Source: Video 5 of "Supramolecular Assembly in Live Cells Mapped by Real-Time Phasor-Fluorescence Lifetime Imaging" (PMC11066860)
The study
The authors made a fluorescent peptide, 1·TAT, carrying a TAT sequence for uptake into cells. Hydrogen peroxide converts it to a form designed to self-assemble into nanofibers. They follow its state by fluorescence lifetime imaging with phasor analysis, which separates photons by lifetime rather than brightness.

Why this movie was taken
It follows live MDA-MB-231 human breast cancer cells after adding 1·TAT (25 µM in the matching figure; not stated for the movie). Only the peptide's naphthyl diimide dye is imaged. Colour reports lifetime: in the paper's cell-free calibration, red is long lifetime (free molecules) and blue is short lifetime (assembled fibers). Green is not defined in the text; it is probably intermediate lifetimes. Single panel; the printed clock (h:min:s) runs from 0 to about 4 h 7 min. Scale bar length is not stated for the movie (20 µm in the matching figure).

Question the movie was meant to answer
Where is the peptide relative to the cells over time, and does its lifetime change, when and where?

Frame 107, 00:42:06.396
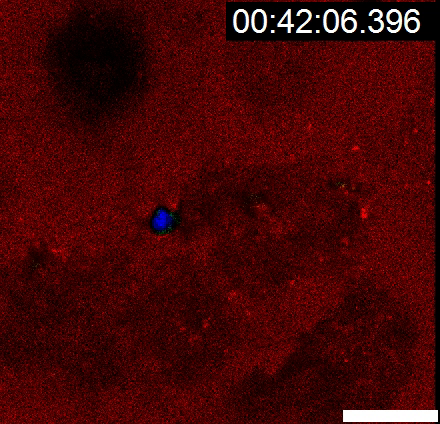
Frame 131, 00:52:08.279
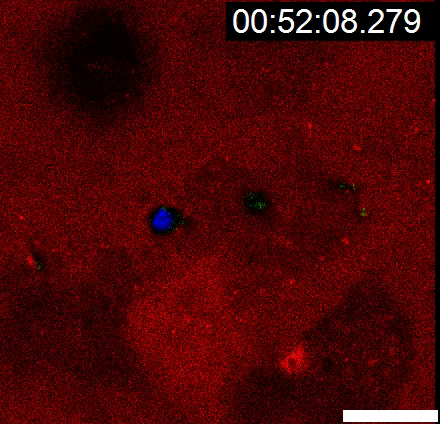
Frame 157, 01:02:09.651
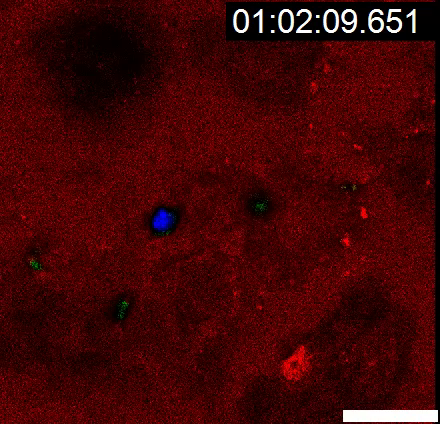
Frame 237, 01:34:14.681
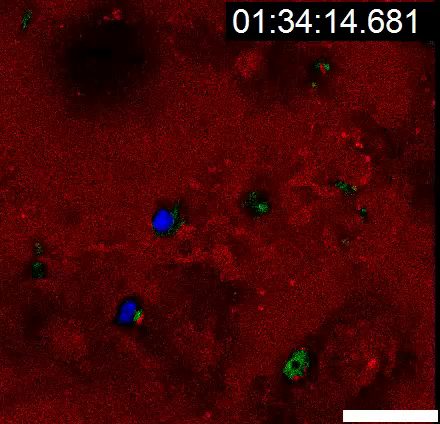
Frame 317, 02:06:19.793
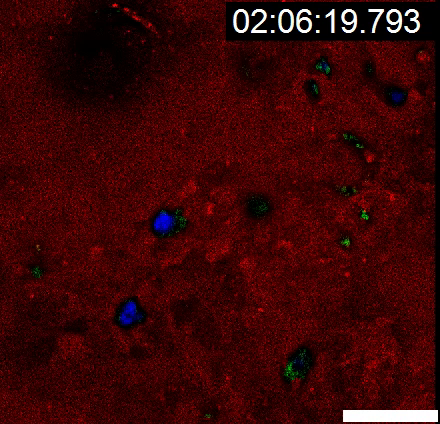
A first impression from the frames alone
Lasting lifetime shortening tracks loss of the membrane barrier, not an intact cell. Seen: the only cell that keeps excluding peptide for four hours shows no sustained intermediate or short lifetime inside. Its margin specks stay mostly long-lived, although peptide clearly reaches its surface. Beside and inside the permeable cells, specks, nuclei and clumps shift to shorter lifetimes and mostly stay shifted. Inference: if peroxide made by living cells drove assembly, the intact, presumably most metabolically active cell should convert at least as well. Conversion may instead need exposed anionic material (nucleic acid, membrane debris) that binds TAT and crowds the dye, or a burst of oxidant from dying cells. With one surviving cell this is a pattern, not a statistic.

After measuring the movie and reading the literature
Two of seven closed cells hold shifted peptide
The cell that kept the peptide out showed almost no shortened lifetime, as the authors say of surviving cells, but 2 of 7 dye-excluding cells scored in the wider movie held intermediate-lifetime spots for two to three hours, so an open membrane does not seem necessary for the first shift.

What cannot be tested comes first: no death dye, peroxide reporter, pre-killed cells or z-stack exists for this movie. 'Closed' below means dye-excluding, and all cells come from one field.

The first reader saw that the one cell excluding peptide for four hours gained no lasting short lifetime while leaky neighbours did, and proposed that the shift tracks loss of the membrane barrier.

For that cell the description is nearly right. Its centre stays at 0.13-0.28 of the bath. Green is at most 2 px for three hours and reaches 3 px or more in 5 of 19 late distinct frames; blue never appears. The same detector finds hundreds of coloured pixels in the leaky central cell and clumps and none in the bath. A faint green spot does recur on its upper edge late, and the cell is out of focus in brightfield, so its vesicles may be missed.

The generalisation does not hold for all closed cells. In the wider movie, which seems to include this field, 7 dark cells could be scored. F has green deep inside its outline in 97-100% of distinct frames from 1 h on, and B from 2 h on, while both stay dark. E is green in 65% of late frames; A, D, G and C are intermittent or nearly blank. So the counterexample is 2 of 7, not the rule. Whether the spots lie inside is likely but not proved: they sit well away from the edge, yet follow the cell's motion only partly (F: y 0.69, x 0.06).

Leak is not sufficient either: the leaky central cell gains more long-lived than intermediate signal.

A weaker association survives. Blue is rare in dark cells (F sometimes, D once) and common outside them. One cell shows an order: mostly red granules while dark, leakage by about two hours, then a green and later blue clump. This does not say whether assembly kills or death promotes assembly, and small spots can hide blue by mixing.

The source paper already states that survivors lacked aggregation and blames efflux. Its figures show the same contrast: peptide-poor spread cells beside bright dying ones (S45), peptide in DAPI-permeable nuclei and clumps (S65), intermediates at nuclei by 30 min (S54), but also green spots in healthy low-dose cells (S46). Lysate alone gives no shift (S57), though detergent removes structured debris.

I judge the observation partly confirmed, the interpretation not supported, and the main pattern already in print. What remains is a small qualification: 2 of 7 closed cells hold lasting intermediate-lifetime spots.

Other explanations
1. Barrier loss required for any shift (the first reader's claim): about 10%. Against: B and F (2 of 7); S46; lysate gives one 2.9 ns locus after 4 h (S57), though detergent-made; leak is not sufficient, since the central leaky cell's bright red rises from 112 to 2368 px while green reaches 415. For: 5 of 7 dark cells lack continuous green; S54 at 30 min shows green mainly at stained nuclei and blue in nearby clumps; S65 shows peptide bright in DAPI-permeable nuclei.
2. Weaker form: death speeds the final step to blue, or favours bulk assembly: about 35%, may coexist with the best explanation. For: blue rare in dark cells, common outside. Against: small spots may hide blue by mixing; F and D show some.
3. Assembly causes death, so leaky cells are those that accumulated most (authors): about 45% as the cause of the association. Against: the paper says morphology changes precede cluster enlargement.
4. The upper-left cell is quiet because it is out of focus: about 40% as a contributor.
5. Green spots in B and F lie above or below the cell: about 20%, raised because motion tracking was mixed.

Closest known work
Nearest, opened: PMC11066860 (source). Same: survivors lack aggregation, dying cells carry it. Left over: green spots in 2 of 7 dye-excluding cells. PMC12224938 (passages opened): glutathione-triggered assembly in MDA-MB-231 with apoptosis and cell-to-cell lifetime change, but of MitoTracker, not peptide. Abstracts only: PMC12715529 (NDI-peptide lifetime imaging in cells), PMC6165022 and PMC8211857 (endosomal trapping and escape of cell-penetrating peptides), PMC11369470 (thrombin peptides aggregate with glycosaminoglycans, precedent for the anionic-crowding idea only).

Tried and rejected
Two tracking runs returned nothing and were repeated lighter. Cell H rejected because of an attached outside clump. First green threshold in the zoomed movie missed the late rim spot, so it was relaxed with a bath control. Display scaling as cause rejected: zero green in the bath throughout. Spot-follows-cell test came out mixed. Searches found no paper scoring assembly lifetime against membrane state; open titles and abstracts only.

